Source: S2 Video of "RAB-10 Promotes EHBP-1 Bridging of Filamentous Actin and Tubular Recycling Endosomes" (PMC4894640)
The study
The authors examine EHBP-1, a binding partner of the small GTPase RAB-10, in the intestinal epithelium of living worms. They test what its individual domains (N-terminal C2-like, central CH, C-terminal coiled-coil) do, using mutants, tagged fragments, and binding assays with lipids and cytoskeletal filaments.

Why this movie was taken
It is one of a set of five comparing wild type, the ehbp-1(tm2523) deletion mutant, and the mutant expressing different two-domain EHBP-1 fragments. This one is the mutant with no fragment added, in a young adult. Green is hTAC-GFP (alpha-chain of the human IL2 receptor), a model cargo taken up independently of clathrin and recycled to the basolateral membrane; it labels endosomes in the intestinal cells. Single panel, one colour, spinning-disk confocal, live worm on an agarose pad with levamisole. 1 frame per second for 3 min (180 frames). No printed clock or scale bar; scale not stated.

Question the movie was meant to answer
What do the hTAC-GFP-labelled endosomes look like, and how much do they move, in an animal lacking normal EHBP-1?

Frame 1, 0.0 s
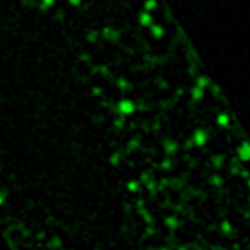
The intestinal epithelium of *C. elegans* is a tube of large polarised cells that constantly internalise and return membrane at their basolateral surface. hTAC-GFP follows this circuit: it enters without clathrin, passes through early endosomes, and is normally carried back to the surface by recycling endosomes. In other work on wild-type worms, these endosomes form a tubular meshwork near the basolateral membrane. RAB-10 recruits EHBP-1, whose C2-like domain can contact membrane lipids and whose CH domain can contact actin, so the protein probably helps couple endosomal membrane to the cytoskeleton that shapes tubules. This mutant tests what happens to cargo carriers, and to their motion, when that link is damaged.

Here the cargo sits mostly in separate, rounded endosomes of very different sizes and loads, several of them close to the cell edge, where a faint line probably marks basolateral membrane. Only weak, short threads lie between them, and no continuous network is evident. This fits cargo held in endosomes that fail to form or maintain recycling tubules, although one optical section could miss a network lying above or below. The broad region with few endosomes may be nucleus, lumen or out-of-plane cytoplasm. A single frame cannot show whether the endosomes move.

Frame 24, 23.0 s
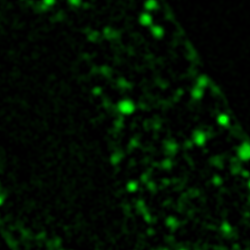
The large cargo-filled endosomes are essentially parked. Over 23 s the rounded endosomes inside the cell and those along its basolateral edge keep the same positions relative to one another, and I see none fuse, split or make a directed run. Motor-driven carriers usually cover micrometres in this time, so these endosomes are probably tethered or caged by crowded cytoplasm. Their hTAC-GFP load also stays about constant, so any cargo entry and exit is either slow or balanced.

The fainter membrane between them is just as settled. A thin strand joins two weak endosomes at the inner margin of the labelled cytoplasm and keeps its line throughout, as does a short beaded chain deeper in the cell. Both flicker from second to second, but no more than the noise of so weak a signal, so the flicker is not evidence of tubules growing or collapsing. Some sparse tubules, or rows of small endosomes, therefore persist here without building a network. Whether the stillness is caused by the mutation needs the wild-type movie, since large endosomes may be slow there too.

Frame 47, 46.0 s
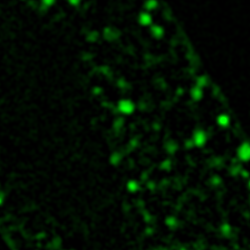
The cargo-loaded endosomes stay parked for a second 23 s. The large ones in the cytoplasm and those along the basolateral edge hold their spacing and roughly their hTAC-GFP load, with no directed run, fusion or fission. A small endosome beside one of the larger ones in the basal cytoplasm remains a separate body throughout. They may be tethered, or merely too close to resolve apart, but being neighbours has not led to visible merging.

The dim membrane holds its pattern too. The beaded chain deeper in the cell and the strand between the two weak inner endosomes keep their course and average brightness from 23 to 46 s. Their momentary gaps and joins look like noise in a weak signal, because a gap in one second does not carry over into the next. No strand lengthens, branches or grows into a network, so this membrane shows neither long-range transport nor resolvable local remodelling in this interval.

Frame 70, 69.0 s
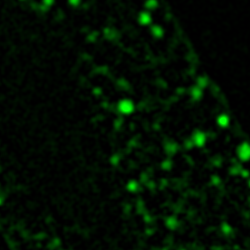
The cargo-filled endosomes remain anchored: after 69 s, those along the basolateral edge and deeper in the cytoplasm still hold the same arrangement and a broadly similar hTAC-GFP load. The small endosome beside a larger one neither merges nor leaves. Small jitter, well under a quarter of an endosome's width and without net displacement, suggests tethering or confinement in crowded cytoplasm, though it cannot tell which.

The dim strand between two weak endosomes in the inner cytoplasm is informative because it keeps its place. It looks broken in some single seconds, but taken over several seconds it is continuous and steady in brightness from 46 to 69 s. A lasting thin tubule explains this better than repeated growth and collapse, although small anchored endosomes too close to resolve would look the same. Some sparse links therefore persist in this mutant without building a visible network.

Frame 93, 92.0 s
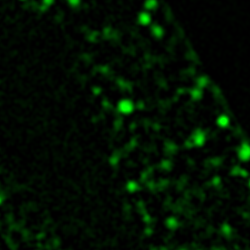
The cargo-filled endosomes stay anchored through a fourth interval, so over 92 s this cell shows no visible long-range transport of its largest hTAC-GFP stores. Those along the basolateral edge and deeper inside keep their places and roughly their load, and the small endosome beside a larger one is still separate. Levamisole paralyses body-wall muscle and is not known to stop intestinal membrane traffic, so the drug is an unlikely cause of this stillness.

The strand between the two weak inner endosomes again keeps its line and average brightness, which supports one lasting thin link. A short beaded chain deeper in the cytoplasm also keeps its course, and may be a constricted tubule or just aligned small endosomes. The faint membrane around them flickers too close to the detection limit to reveal budding or fusion. Sparse tubular links probably survive here, without visibly emptying the large endosomes.

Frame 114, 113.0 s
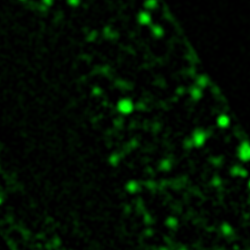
The large hTAC-GFP stores stay anchored, but two dim endosomes vanish abruptly, the first sudden remodelling in this cell. A small one beside a bright endosome in the deeper cytoplasm is present at 98 s and gone at 99 s. A larger, irregular one, lying inward of the large endosome with the small companion, keeps its place until 111 s and is gone at 112 s. Each loses its signal within one second, without first sliding away. No nearby endosome, the companion included, gains a matching amount of cargo, so merging with a neighbour is not supported. Because the neighbours keep their brightness in the same second, neither bleaching nor a shift of the whole focal plane explains the losses. A quick escape in depth, or fusion or rupture that spreads the cargo too thinly to see, would fit. The faint signal between the irregular endosome and the companion is no stronger just before the loss than earlier, so no bridge is shown.

Elsewhere, the strand between the two weak inner endosomes keeps its line. Thus low-cargo compartments can still change within a second in this mutant, while heavily loaded endosomes do not travel.

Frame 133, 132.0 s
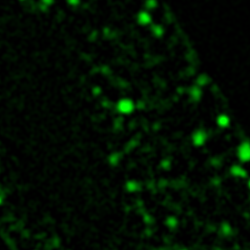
The long-stable pairing in the basal cytoplasm ends within about a second. The small companion stays beside its larger neighbour through 126 s, fades sharply at 127 s and is gone by 128 s, much as the two dim endosomes vanished before it. The larger endosome is left as a compact body. Had the companion's cargo simply been added to it, the neighbour should have brightened by roughly a quarter, but its hTAC-GFP does not rise. Plain merging is therefore unlikely. Rapid detachment in depth, or a fusion or rupture that dilutes the cargo elsewhere, fits better, and one optical plane cannot separate these.

Near the basolateral edge, the larger of two small touching endosomes brightens by about a third between 113 and 132 s, while its partner stays about the same. It could be gaining cargo or moving into focus. The two lobes usually remain distinguishable, so docking is supported but fusion is not.

The other large stores stay parked, and the inner strand keeps its line. Dim compartments can therefore be lost quickly without normal EHBP-1, while long-range transport remains unseen.

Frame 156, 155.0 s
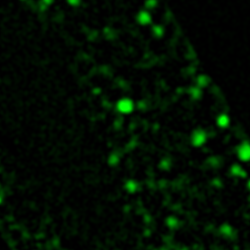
The pair of touching endosomes near the basolateral edge stays in contact without completing fusion. Two unequal lobes with a narrowing between them persist to 155 s, and the larger one holds its recent gain in signal. Stable docking, or one endosome with a constricted bud, fits. In the basal cytoplasm, no companion returns beside its larger neighbour. That makes a brief focus shift less likely, but without a cargo gain it does not prove merging.

The other large endosomes remain parked, but their hTAC-GFP signals have slowly diverged. Compared with the start, the inner member of another edge pair has lost nearly a third and one deep endosome about a fifth, while a large endosome at the edge has gained. Bleaching alone cannot brighten some and dim others, so slow cargo exchange or small local focus changes are probably involved. A faint beaded line between the most heavily loaded endosome and a basolateral pair keeps its course, and the small spot nearest the loaded endosome brightens. It could be a thin tubule or aligned small endosomes, but no cargo visibly moves along it.

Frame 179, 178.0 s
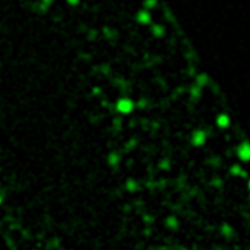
The loaded endosomes end the movie where they began it: over almost three minutes, the large hTAC-GFP stores along the basolateral edge and in the cytoplasm do not travel. Their signals do change, slowly and in both directions. One deep endosome has lost over a quarter of its signal and the inner member of one edge pair over a third, while a large endosome at the edge has gained about a third. Slow cargo loss and gain are possible, though bleaching and small focus changes could contribute. The unequal pair near that edge still shows two lobes, which favours stable docking or a constricted bud over fusion in progress.

The sparse links are durable. The beaded line from the most heavily loaded endosome toward a basolateral pair and the inner strand both keep their courses. Lasting thin tubules, or rows of anchored small endosomes, explain this better than repeated growth. A mid-cytoplasmic endosome keeps its place and compact shape, without budding.

Cargo held in separate, anchored endosomes with few tubules fits a weakened membrane–actin link, but only the wild-type and fragment-rescue movies can assign this to EHBP-1 loss.

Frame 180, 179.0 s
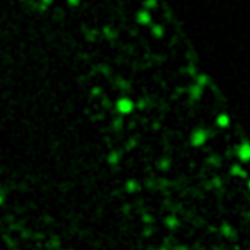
The system did not visibly change in this last second: the loaded endosomes keep their places and their hTAC-GFP, and the unequal pair near the basolateral edge stays in contact.

The dim membrane shows how far to trust the faint links. The beaded line from the most heavily loaded endosome toward the basolateral pair looks interrupted in its middle, and the weak strand in the deeper cytoplasm breaks into patches, but differences of this size between one second and the next are what noise produces in so weak a signal. They say nothing about tubules flexing or breaking. What can be trusted is the part that stays put over many seconds: the inner strand, the deep beaded chain and the small endosomes along the beaded line. For that line, aligned small endosomes fit as well as a thin tubule. The secure result is cargo held in separate, nearly immobile endosomes for three minutes, without a visible tubular network.

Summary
Intestinal cells normally return clathrin-independent cargo to the basolateral membrane through recycling endosomes, which form a tubular meshwork in wild-type worms and collapse without RAB-10 or EHBP-1 (PMC7239482). RAB-10 recruits EHBP-1, whose CH domain binds actin. In this ehbp-1 mutant, hTAC-GFP sits mainly in separate, rounded endosomes of unequal load, with no continuous network (0 s). From 0 to 179 s most large endosomes shift by less than a quarter of their width and make no directed run, suggesting tethering or confinement.

Change is local. Three dim endosomes, all stable until then, each vanish within about a second: at 98–99 s, 111–112 s and 126–128 s. No neighbour gains matching cargo, so simple merging is not supported; escape in depth, or fusion or rupture that dilutes the cargo, remains possible. Signals of the larger endosomes drift slowly in both directions, with one deep endosome losing over a quarter and one at the edge gaining about a third by 178 s. Faint threads keep fixed lines, and their flicker is no more than noise, so they may be sparse lasting tubules or aligned small endosomes.

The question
The movie answers this well for this animal. Its hTAC-GFP-labelled endosomes are mostly rounded, separate bodies of varied size and load, with only weak links between them (0, 46 and 113 s), and the large ones hardly move over three minutes (compare 0, 113 and 179 s). The wild-type movie of the same series looks quite different: hTAC-GFP fills a branching meshwork whose tubules rearrange over seconds to minutes, though some bright spots are stationary there too. Faint membrane in the wild type changes measurably from second to second; here it does not, beyond noise. The contrast fits a need for EHBP-1 in making and moving recycling tubules, but with one animal per genotype, one optical plane and unequal brightness it is not proof.

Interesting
1. Three dim endosomes disappear in about a second each, after roughly 100 s or more without change, and none appears as abruptly. This could be fusion with the surface or a larger compartment, rupture, or a jump out of the plane. Confidence in the losses is high, in any cause low. Fast z-stacks, or a pH-sensitive tag that reports exposure at the surface, would test it. The larger endosome beside the last one tilts toward the companion's former side but does not brighten.

2. Near the basolateral edge, one small endosome is dim at 0–46 s and more than doubles its signal by 132 s, touching a smaller partner through 179 s. It could be gaining cargo while docked, or entering focus. Confidence in the brightening is high, in cargo gain low. Volumetric imaging with RAB-5, RAB-10 and RME-1 markers would help.

3. A strand between the two weak inner endosomes keeps one line for three minutes. Some tubules, or a cytoskeletal track holding small endosomes, may survive in the mutant. Confidence in its persistence is high, in its being a tubule low. Super-resolution or electron microscopy, plus imaging hTAC-GFP with actin and microtubule markers, would distinguish these.

